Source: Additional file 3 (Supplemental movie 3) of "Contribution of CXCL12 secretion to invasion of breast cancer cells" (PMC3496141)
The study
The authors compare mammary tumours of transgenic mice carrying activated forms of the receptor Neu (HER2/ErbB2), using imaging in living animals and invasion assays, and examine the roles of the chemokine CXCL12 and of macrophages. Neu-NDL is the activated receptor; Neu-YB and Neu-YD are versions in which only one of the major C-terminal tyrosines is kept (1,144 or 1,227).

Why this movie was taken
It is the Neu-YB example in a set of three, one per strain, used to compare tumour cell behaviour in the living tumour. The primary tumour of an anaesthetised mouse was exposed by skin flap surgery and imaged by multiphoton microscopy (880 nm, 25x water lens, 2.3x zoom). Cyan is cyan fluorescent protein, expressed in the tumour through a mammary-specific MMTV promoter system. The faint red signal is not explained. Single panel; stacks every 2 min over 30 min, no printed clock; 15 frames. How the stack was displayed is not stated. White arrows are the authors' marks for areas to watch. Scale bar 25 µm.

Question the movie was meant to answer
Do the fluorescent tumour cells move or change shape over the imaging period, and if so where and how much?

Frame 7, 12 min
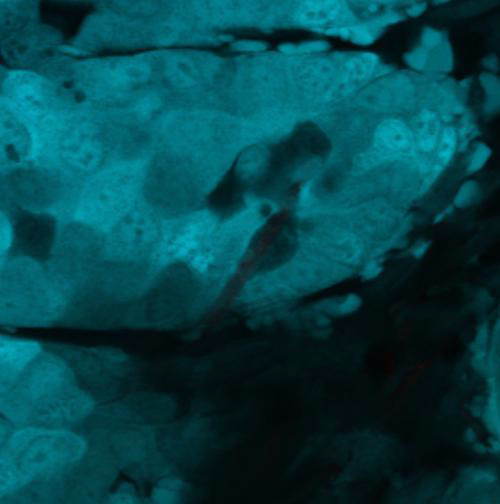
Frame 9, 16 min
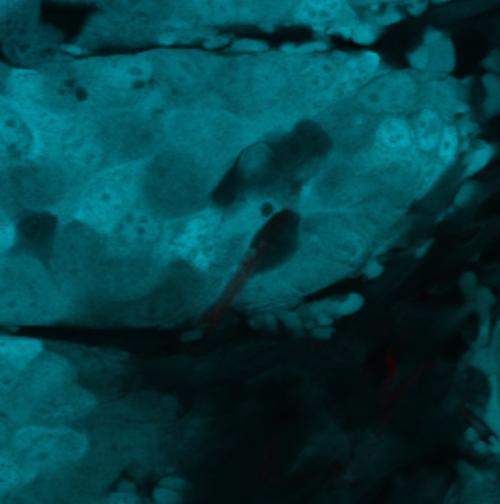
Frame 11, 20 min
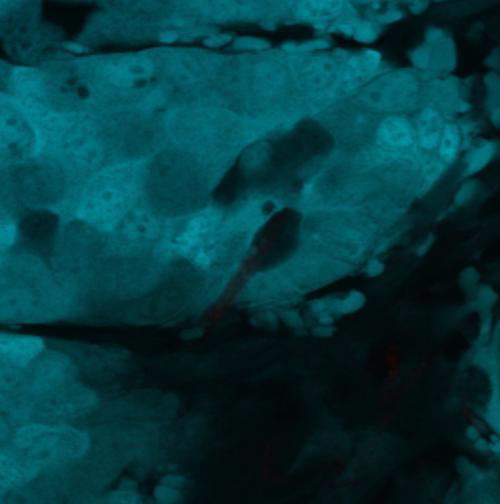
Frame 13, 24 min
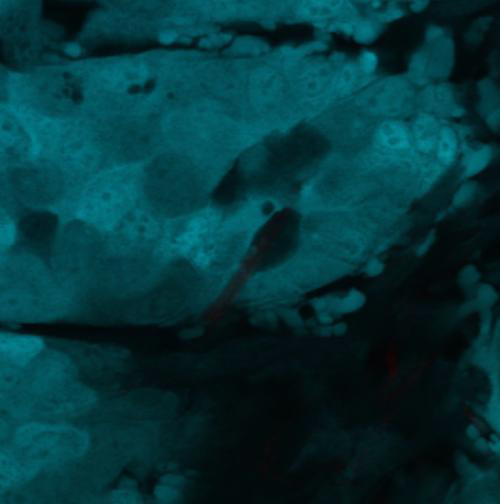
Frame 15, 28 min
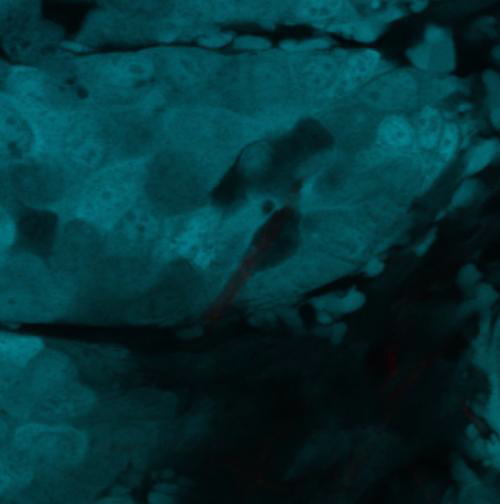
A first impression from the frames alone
Sharp dark gap opens among the marginal bodies while a neighbouring bead extends into the stroma. Seen: a dim seam at 20-22 min becomes a sharply bounded CFP-free gap about 6 µm wide at 24 min. It persists and lengthens to 28 min while a bead at the cluster's outer edge reaches further into the stroma. Adjoining nest cells keep their detail, so a whole-field depth change explains this poorly. Inference: bodies may be retracting from each other, one may be swelling, or an unlabelled host cell may be wedging in. A macrophage is one candidate, but no host cell is labelled. Local tilt and the tissue jerk at 24 min remain alternatives.

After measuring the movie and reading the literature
Tumour cell bead advances as gap opens behind
In one place at the edge of a living mouse mammary tumour nest, a sharp dark hole opened within two minutes while a rounded bead appeared about 15 µm away toward the stroma; one tumour cell may have pulled in its rear as it pushed out its front, but this was seen once and the cell's outline was not labelled.

First, the limits. This is one event in one of three movies. The tests that would decide its cause, neighbouring z-planes and membrane or host-cell labels, cannot be run on this file.

At the stromal margin of the central nest, small CFP-positive bodies form a cluster. The first reader saw a dark gap open among them as a bead reached into the stroma. Both are there. A dim seam at 18-22 min becomes a hole 6.1 µm wide at 24 min and 7.1 µm at 26 min, as dark as the darkest nearby seam. The bead site, empty in the first twelve frames, fills at 24 min; a second lobe follows at 26 min. Then growth stops.

The tissue jerk at 24 min affects only the upper scan lines. Five landmarks around the gap move by at most 1 px in that step, with matches of 0.963-0.998, so a general depth change explains the abrupt step poorly. It may explain the slower dimming before it: the tissue drifted and changed focus at frames 7-8.

What the first reading missed is the pairing. Gap loss and bead gain occur in the same two intervals, 15 µm apart, and end together. The gap's core empties before its lower end. Its flanks do not part; the dim thing between them disappears. Among 113 compact gain/loss pairs found in quiet windows of the three movies, these two steps rank first and second. Against that, the next two fall at the focus change, and I set the search knowing the event.

I infer, at about 55%, that one tumour cell or process withdrew its rear while pushing out bleb-like lobes. Loss covers only 70% and 46% of gain in the two steps, so some material came from outside the plane. A host cell taking the space is not excluded, and nothing identifies a macrophage. Active motility and stress blebbing after surgery or illumination are not separated.

No comparable pair was found in the other two movies (0 of 2), but barely half of the Neu-YD windows could be tested. A bead alone grows in the Neu-NDL movie, so bead growth is not special to Neu-YB.

The paper plots moving cells, defines motility by protrusion length, and an arrow points near this site; I found no mention of the gap. Amoeboid movement in living mammary tumours is known, as is bleb inflation with cell-body contraction in zebrafish. What remains is a single measured example of a known kind.

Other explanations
1. Unlabelled host cell (e.g. macrophage) or fluid pocket enters and displaces a dim tumour process whose front bulges as the bead: 20%. For: gap is sharp, rounded and as dark as the seam; Neu-YB has most F4/80 macrophages (Fig. 4). Against: flanks are not pushed apart, no red rise in the gap, and it must also explain the distant bead. Cannot be excluded.
2. Local focus change or tilt reveals a pre-existing gap and bead: 13%. For: real drift and focus change, 5 µm z-steps, gain/loss pairs at the 7 to 8 focus change. Against: at 12 to 13 nest and neighbours are almost unchanged, whereas at 7 to 8 the small bright body changed mean by +0.17 and the right body by +0.06; two lobes appear in turn. Probably contributes to dimming in frames 9-12.
3. Two unrelated events (local retraction, and a bleb from another cell): 10%. Shared timing over two steps argues against it; one case cannot exclude it.
4. Scan-jerk artefact: <2%. The jerk ends above y about 180 and the change persists.
5. Bodies retracting from each other: not favoured; flanks do not part, the centre empties.

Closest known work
Nearest opened: PMC1159039 (passages read). Multiphoton imaging of CFP/GFP mammary tumours in living mice; motile cells moved with amoeboid characteristics, edges up to 8 µm/min. Same: amoeboid shape change in living mammary tumour. Differs: cells crawling on collagen in experimentally generated tumours; no paired rear gap in the passages read.
PMC6391022 (passages read): in zebrafish germ cells bleb inflation coincides with cytoplasmic inflow and contraction of the cell body, including two consecutive blebs. Same: front gain with rear loss. Differs: species, cell type, seconds not minutes.
PMC3046446 (passages read): intravital PyMT tumours, CFP tumour cells and GFP macrophages, counts of moving cells; different oncogene.
PMC3496141 (source; passages read, Figs 3 and 4 viewed): same movie, class of event counted.
Search abstracts only, not opened: PMC6370915, PMC4651903 (amoeboid melanoma), PMC9337749 (bleb review).
Left as new: one measured example of a margin gap and a front bead changing together in an ErbB2-driven tumour.

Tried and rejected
Phase correlation gave isolated false shifts and was replaced by template matching. A patch residual ranking put the gap patch above the 97th percentile of the lower field at every step from frame 7 on, even before the visible opening, so it does not date the event. The first cross-movie search was dominated by tissue motion and did not list the event among its top hits; discarded. A quiet-window search recovers the event but at its low threshold gives 81 pairs in the main movie alone, so pairing by itself is common; its output was cut off, a rerun returned nothing, and the coarser version in a check is used. Of its 4 strong main-movie pairs, 2 are at the focus change, so strength alone does not prove cell movement. Larger gains without a paired loss occur elsewhere (e.g. frame 4 to 5 at x473 y159). A low-threshold gap area in frames 1-4 came from uncorrected drift; a check replaced it. The S1 frame 1 bead value is contaminated by drift or the arrow and not used.

